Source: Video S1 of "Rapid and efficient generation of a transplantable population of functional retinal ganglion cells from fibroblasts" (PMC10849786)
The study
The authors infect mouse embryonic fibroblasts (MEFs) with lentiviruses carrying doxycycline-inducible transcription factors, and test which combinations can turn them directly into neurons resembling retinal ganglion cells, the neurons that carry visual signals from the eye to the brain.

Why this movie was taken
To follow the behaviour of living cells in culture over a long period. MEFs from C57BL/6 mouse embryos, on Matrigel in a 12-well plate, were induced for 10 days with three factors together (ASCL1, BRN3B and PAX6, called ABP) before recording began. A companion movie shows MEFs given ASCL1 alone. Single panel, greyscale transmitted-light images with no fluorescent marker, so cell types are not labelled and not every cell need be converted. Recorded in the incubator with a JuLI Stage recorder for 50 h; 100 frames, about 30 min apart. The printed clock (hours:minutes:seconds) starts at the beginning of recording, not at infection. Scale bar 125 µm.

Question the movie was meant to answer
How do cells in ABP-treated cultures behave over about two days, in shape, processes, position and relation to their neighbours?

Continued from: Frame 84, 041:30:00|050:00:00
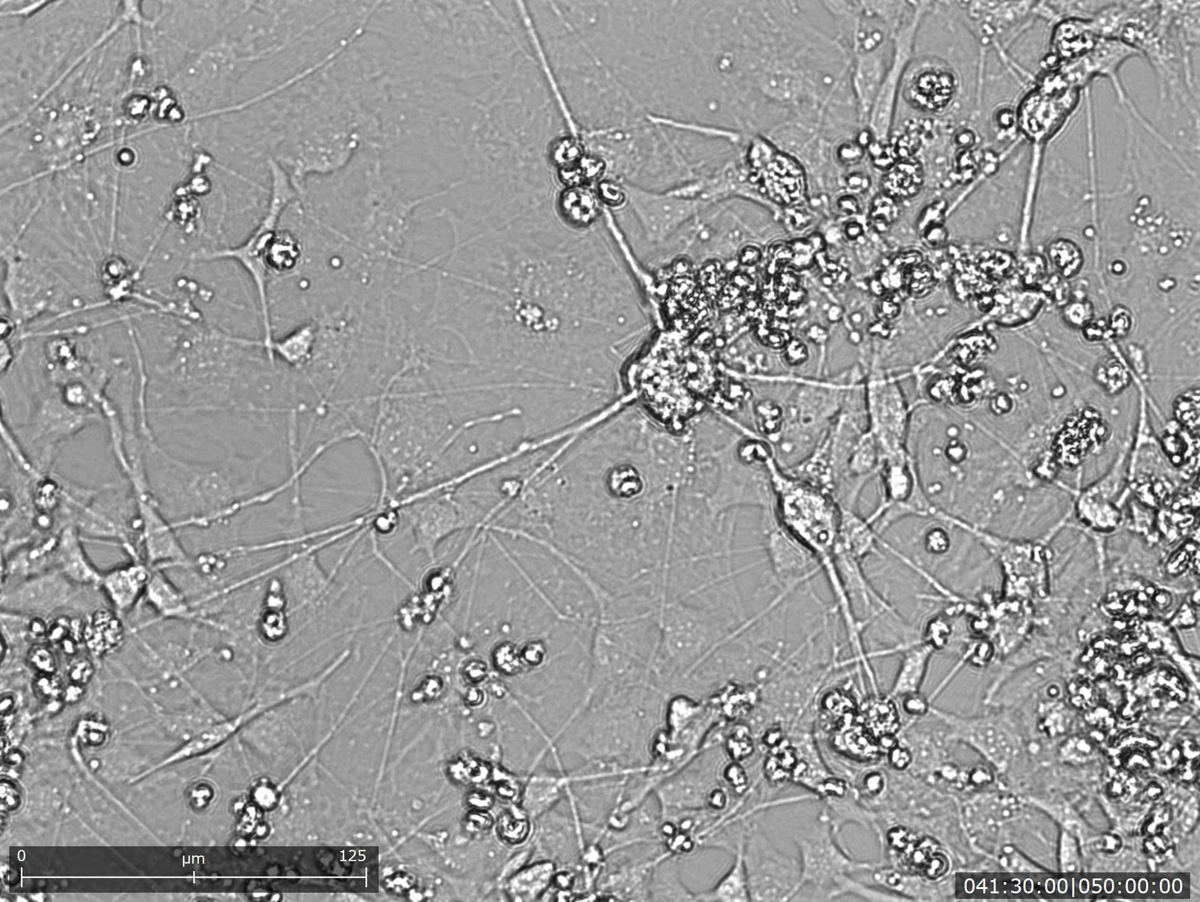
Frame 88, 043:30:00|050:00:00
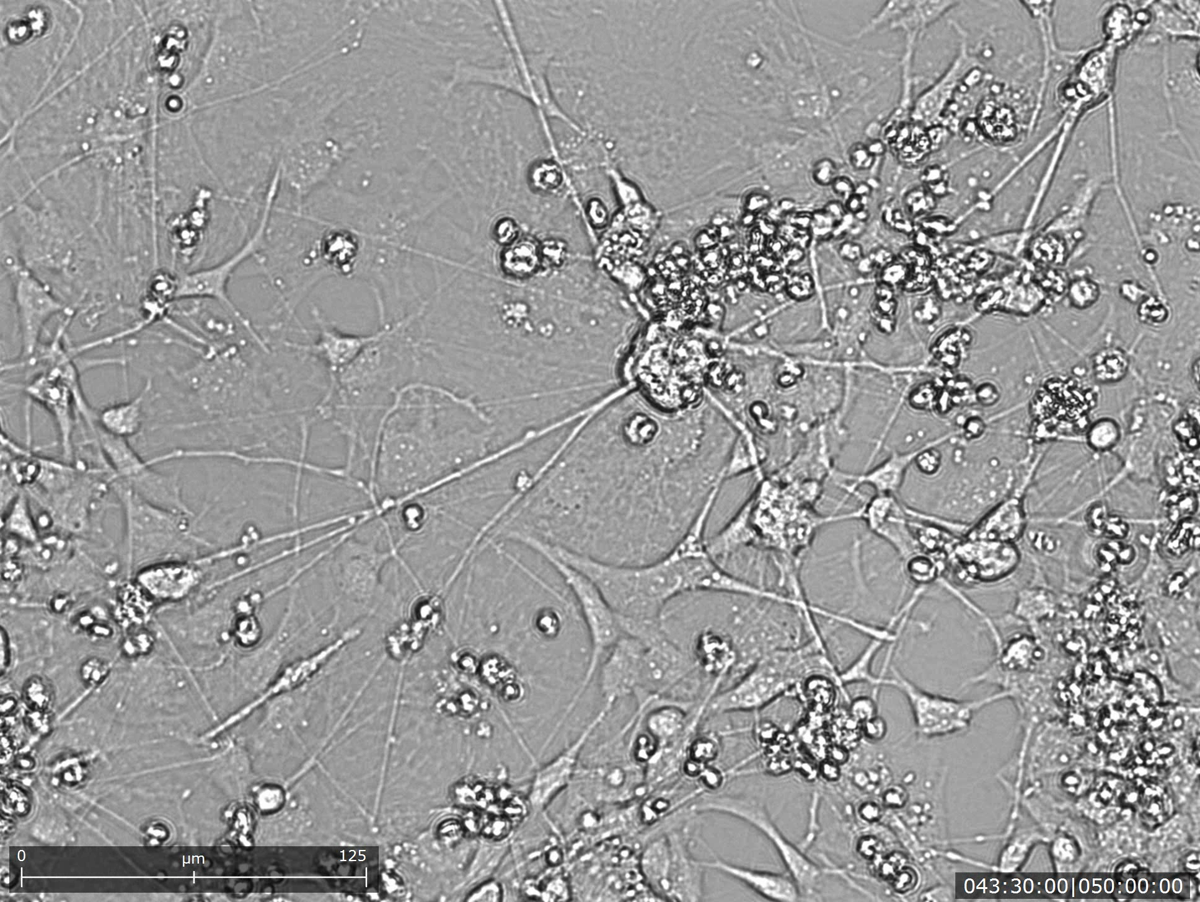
The right-hand ball now loses its smooth, rounded form as a new link builds up between it and the many-armed group to its right. That group draws in its arms to a compact body by 42:00 and shifts about 20 µm up-left, mostly by 43:00. Small cells crowd against the ball at 42:30, then stretch along straight strands toward the group at 43:00. By 43:30 the ball is flatter and granular, probably with stronger grip on Matrigel and sideways pull.

A blunt-ended, roughly 60 µm process beside the bridge at 42:30 ends up as an arm of a triangular cell left of the ball. Peeling from the bundle or a cell leaving the ball fits better than such rapid outgrowth.

Above, a granule-filled cell travels about 60 µm onto the upper strand, and debris there is displaced, supporting passive transport. At upper left, the three-armed cell loses its teardrop contact and separates from its debris. The central mass barely moves despite this exchange, so its pulls are probably balanced.

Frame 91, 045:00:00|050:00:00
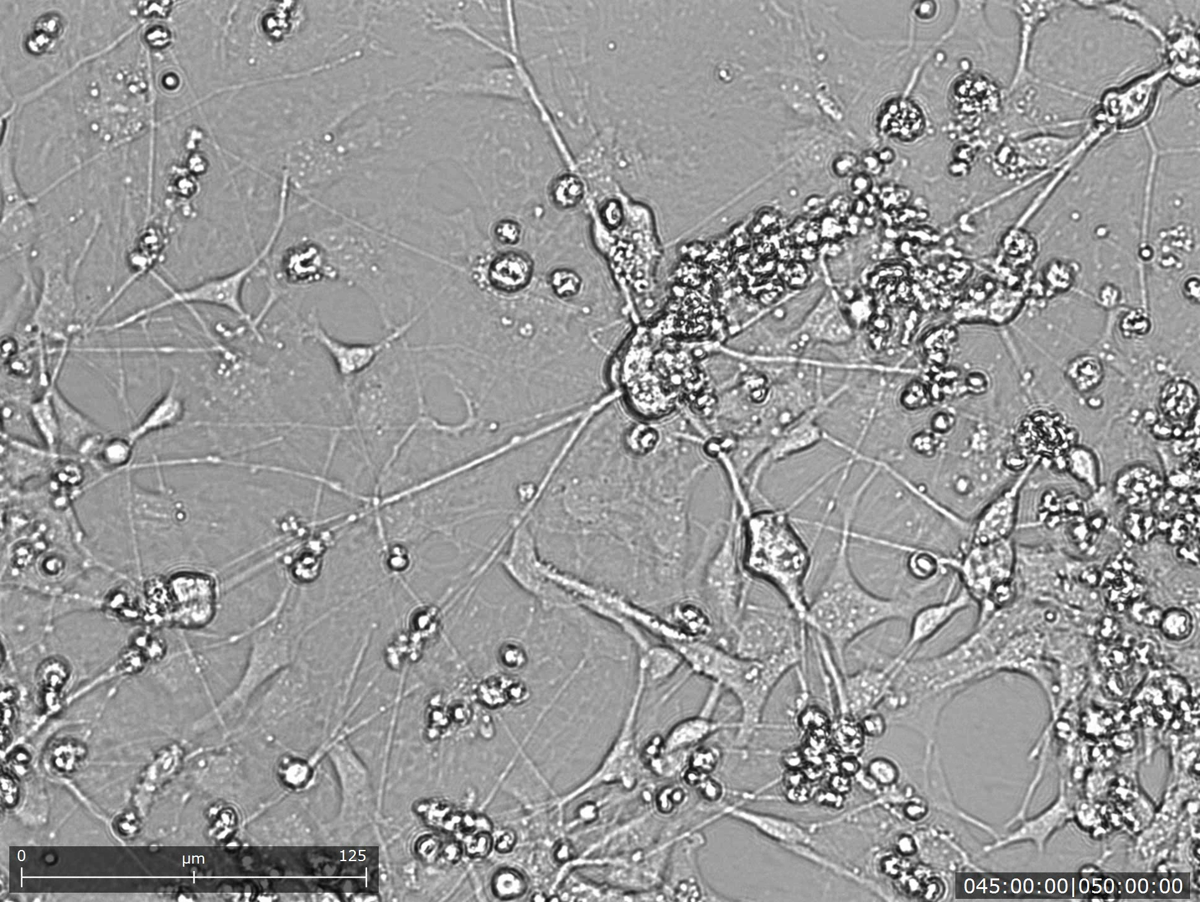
The right-hand ball regains its compact form, so its flattening was brief and did not mark a lasting grip on Matrigel. It stretches along its cable by 44:00, then moves about 15–20 µm down toward its bridge and becomes smooth-edged by 45:00. The triangular cell beside it loses contact and becomes a long, detached spindle; losing sideways anchors would let cortical contraction round the ball again. Below it, the bridge splays into separate strands by 45:00, so bundling is reversible.

Small somata apparently travel both ways between the groups. One leaves the many-armed group and covers about 35 µm toward the central mass, with straight strands running behind it, as expected of soma translocation along a process. Another appears to climb about 25 µm from below to that group, whose two bodies line up end to end.

At lower right, flat cells now border a rounded gap, consistent with tension along its rim. At lower left, the long spindle contracts to a compact body by 44:30, while the central mass shifts only slightly.

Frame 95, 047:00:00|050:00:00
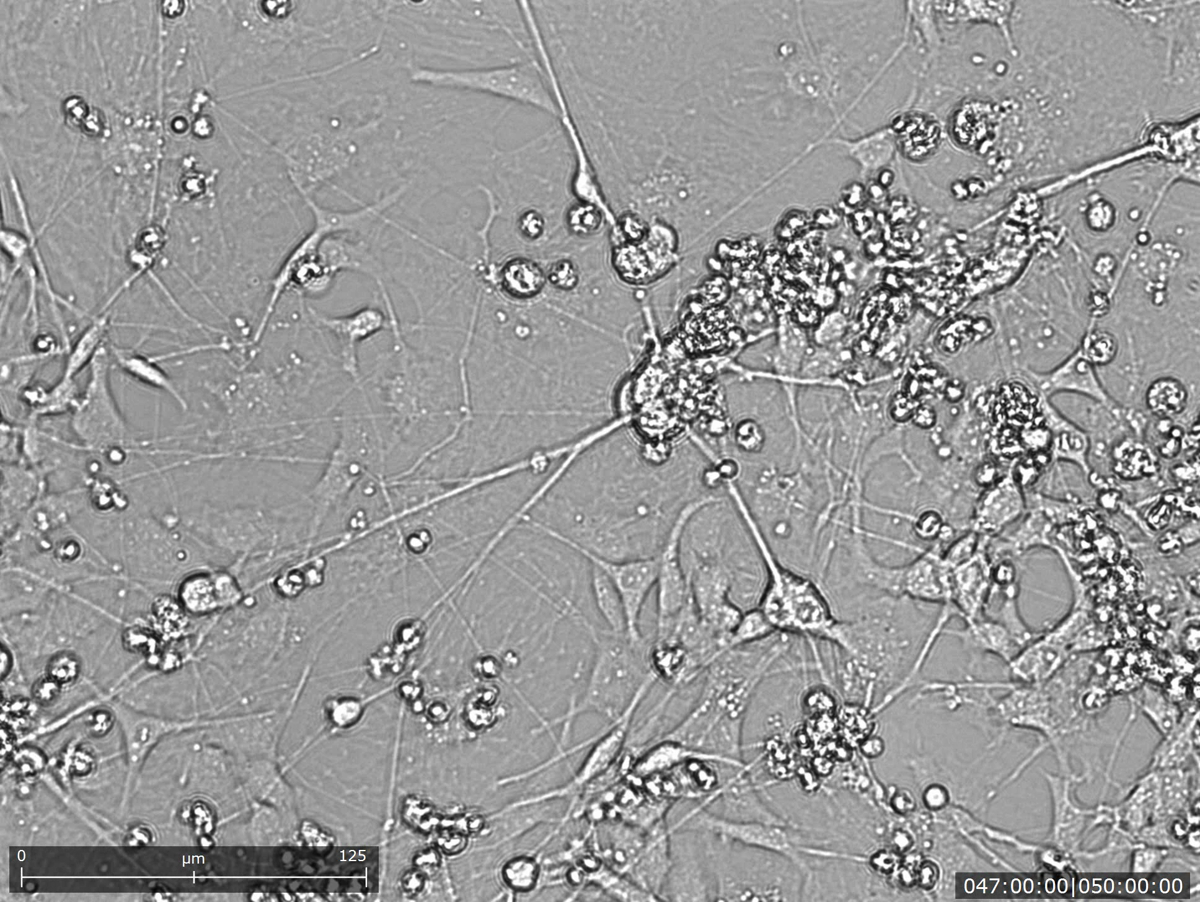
The right-hand ball is being drawn away from the central mass, probably because flat cells gripping the Matrigel below it now outpull its cable. It moves about 20 µm toward its bridge, and the cable lengthens by nearly as much yet stays straight. By 47:00 the ball is a triangle with its broad base set among flat cells, so its recovery of a compact form was again brief. Its strands toward the many-armed group are still present at 46:30 but no longer reach it at 47:00, while that group's compact bodies give way to flat, branched cells. A spindle-shaped body lies along the cable only at 45:30; whether it joined the ball is unresolved.

Above, the granule-filled cell rounds up, leaving a thin strand to the mass, and by 46:00 a small soma appears on the strand above it, consistent with translocation. At upper left, the three-armed cell travels about 30 µm onto a debris sphere, so its separation from debris was not lasting. Uptake is possible but not shown.

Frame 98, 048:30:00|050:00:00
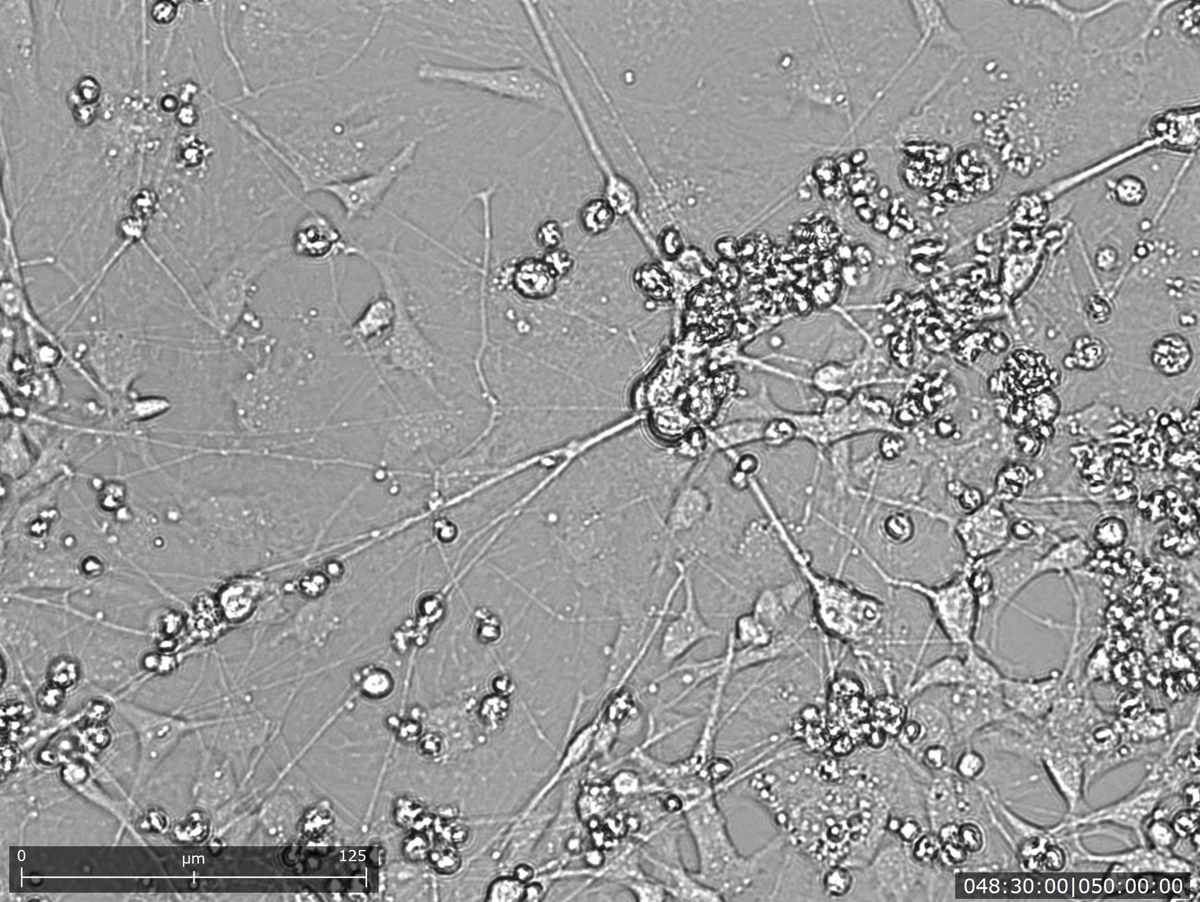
The central mass and its neighbours pull closer, while the right-hand ball escapes the flat cells that had gripped it. The mass shifts about 10 µm toward the right and the ball about 17 µm the same way, so their cable lengthens slightly yet stays straight. By 48:00 the ball is a teardrop clear of those cells, so its hold on them was brief. Above, the granule-filled cell elongates and settles about 15 µm nearer the mass. The left cable's two strands now separate roughly 20 µm farther out, consistent with zippering.

To the right, a cell body spreads on a previously bare process at 47:30, then becomes a small oval soma, fitting translocation. A flat cell also bridges there by 48:30.

At upper left, the three-armed cell crawls off, leaving its debris sphere behind, which argues against uptake of that sphere. Below the ball, by contrast, a granule-filled cell compacts by 48:00 and then flattens with its granules dispersed through it, supporting engulfment.

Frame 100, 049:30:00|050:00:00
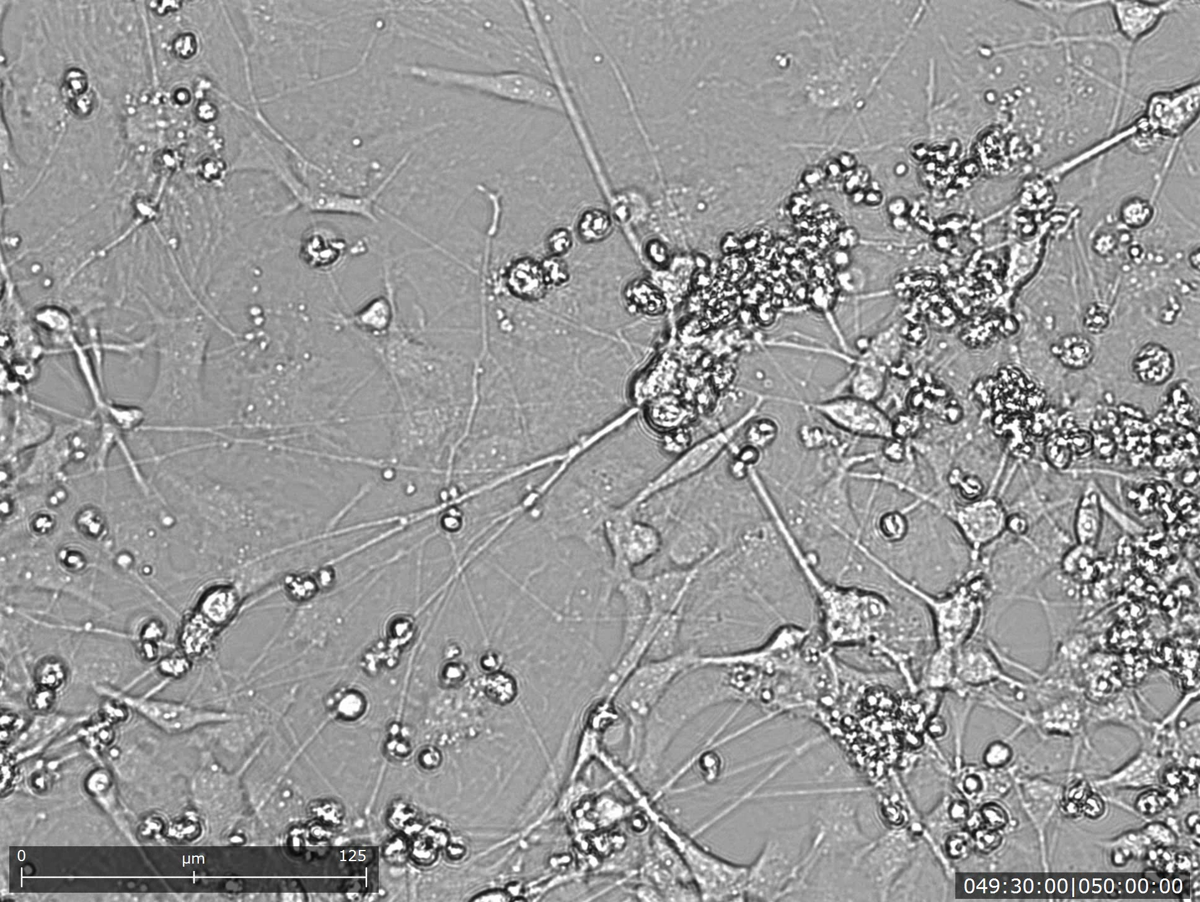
Contraction is opening the sheet of flat cells below the right-hand ball, while the ball and the central mass hardly move. By 49:00 the granule-filled cell there draws up against the debris clump, its dispersed granules gathering with it. That supports uptake or firm attachment. A gap opens behind it with a concave edge, crossed by straight strands, as expected when cell tension overcomes Matrigel adhesion. A small soma reaches the ball's left side by 49:00, then trails a long arm along the rim of this gap.

The right cable's upper end no longer visibly meets the mass at 49:30, where a spindle cell, probably the flat one below the mass at 49:00, now crosses. The cable stays straight and the ball does not recoil, so a hidden link or a new anchor fits better than a clean break.

Right of the mass, the bridging flat cell tapers by 49:00, then contracts to a lens-shaped soma, so its spread form was brief. At far left, a cell becomes long and multi-armed within the last half hour.

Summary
Cells in this ABP-treated culture form a mechanical network: compact groups, probably converting cells, are joined by taut processes and pull against one another and against Matrigel-gripping flat cells, probably fibroblasts. Groups are already linked at 0 h. The central group compacts by 4 h, the left group closes in from 4–17 h, and the two share one contour by about 19 h with rounded cells still visible inside it. Cortical contraction, adhesion and process tension probably drive this. Aggregation is not simply inward. A cell left behind moves outward by 21:30 as the upper stalk stretches, the mass closes that stalk by 29:00, and the right-hand ball is repeatedly drawn in and out (26:30, 33:00, 47:00) while its cable usually stays straight. Small somata appear to slide along strands at 38:00 and 45:00, and single cells switch between flat, spindle and multipolar forms within an hour or two. Dying spheres gather into clumps, probably carried by moving cells. By 49:30 the mass persists, but the right cable no longer visibly reaches it.

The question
The movie answers the behavioural question clearly, but its cause only partly. Many cells migrate, extend or withdraw processes, and cluster into groups connected by bundled strands. Frames 0:00, 4:00, 17:00 and 21:30 show groups tightening and merging; 33:00 and 41:30 show the mass with straight cables; 38:00 and 45:00 suggest soma movement along strands. Contacts are dynamic, with cells leaving and links lost (21:30, 39:00, 49:30), so connection does not mean permanence. Without markers, neither neuronal identity nor retinal ganglion cell fate can be assigned. The authors' caption reports no self-organization with ASCL1 alone. In that companion field the largest patches of refractile material are about 1.5 to 5 times smaller, but these include debris and the difference exists from the first frame. One field each cannot show that ABP causes the clustering; uninfected controls and many fields are needed.

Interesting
Strands join and separate. Side strands merged with cables (13:00–17:00, 29:00, 35:30) and a bundle splayed at 45:00. In olfactory axons, adhesion competes with tension to set such zippering (PMC5478281), and the same may hold here. I am fairly sure of the geometry, less of the mechanism. Tubulin and membrane labels, laser cutting and blocking NCAM or L1 would test it.

Cables lengthen while staying straight as their groups move apart (21:30, 26:30, 47:00). This could be elastic stretch, towed growth or slippage of strands. I am confident of the lengthening, unsure of its cause. Fiducial marks along neurites, recoil after cutting and myosin II inhibition would separate these.

Live cells may clear dead ones, as fibroblasts are known to be able to do (PMC5712531). Granules lined up inside a spindle at 35:30 and moved with a cell at 48:30–49:00, although another cell left its sphere behind. Engulfment is likely for some cells, with fragments lying on top as the alternative. pH-sensitive dyes on apoptotic debris, confocal sections and lineage labels would show uptake and whether fibroblasts or converting cells do it.

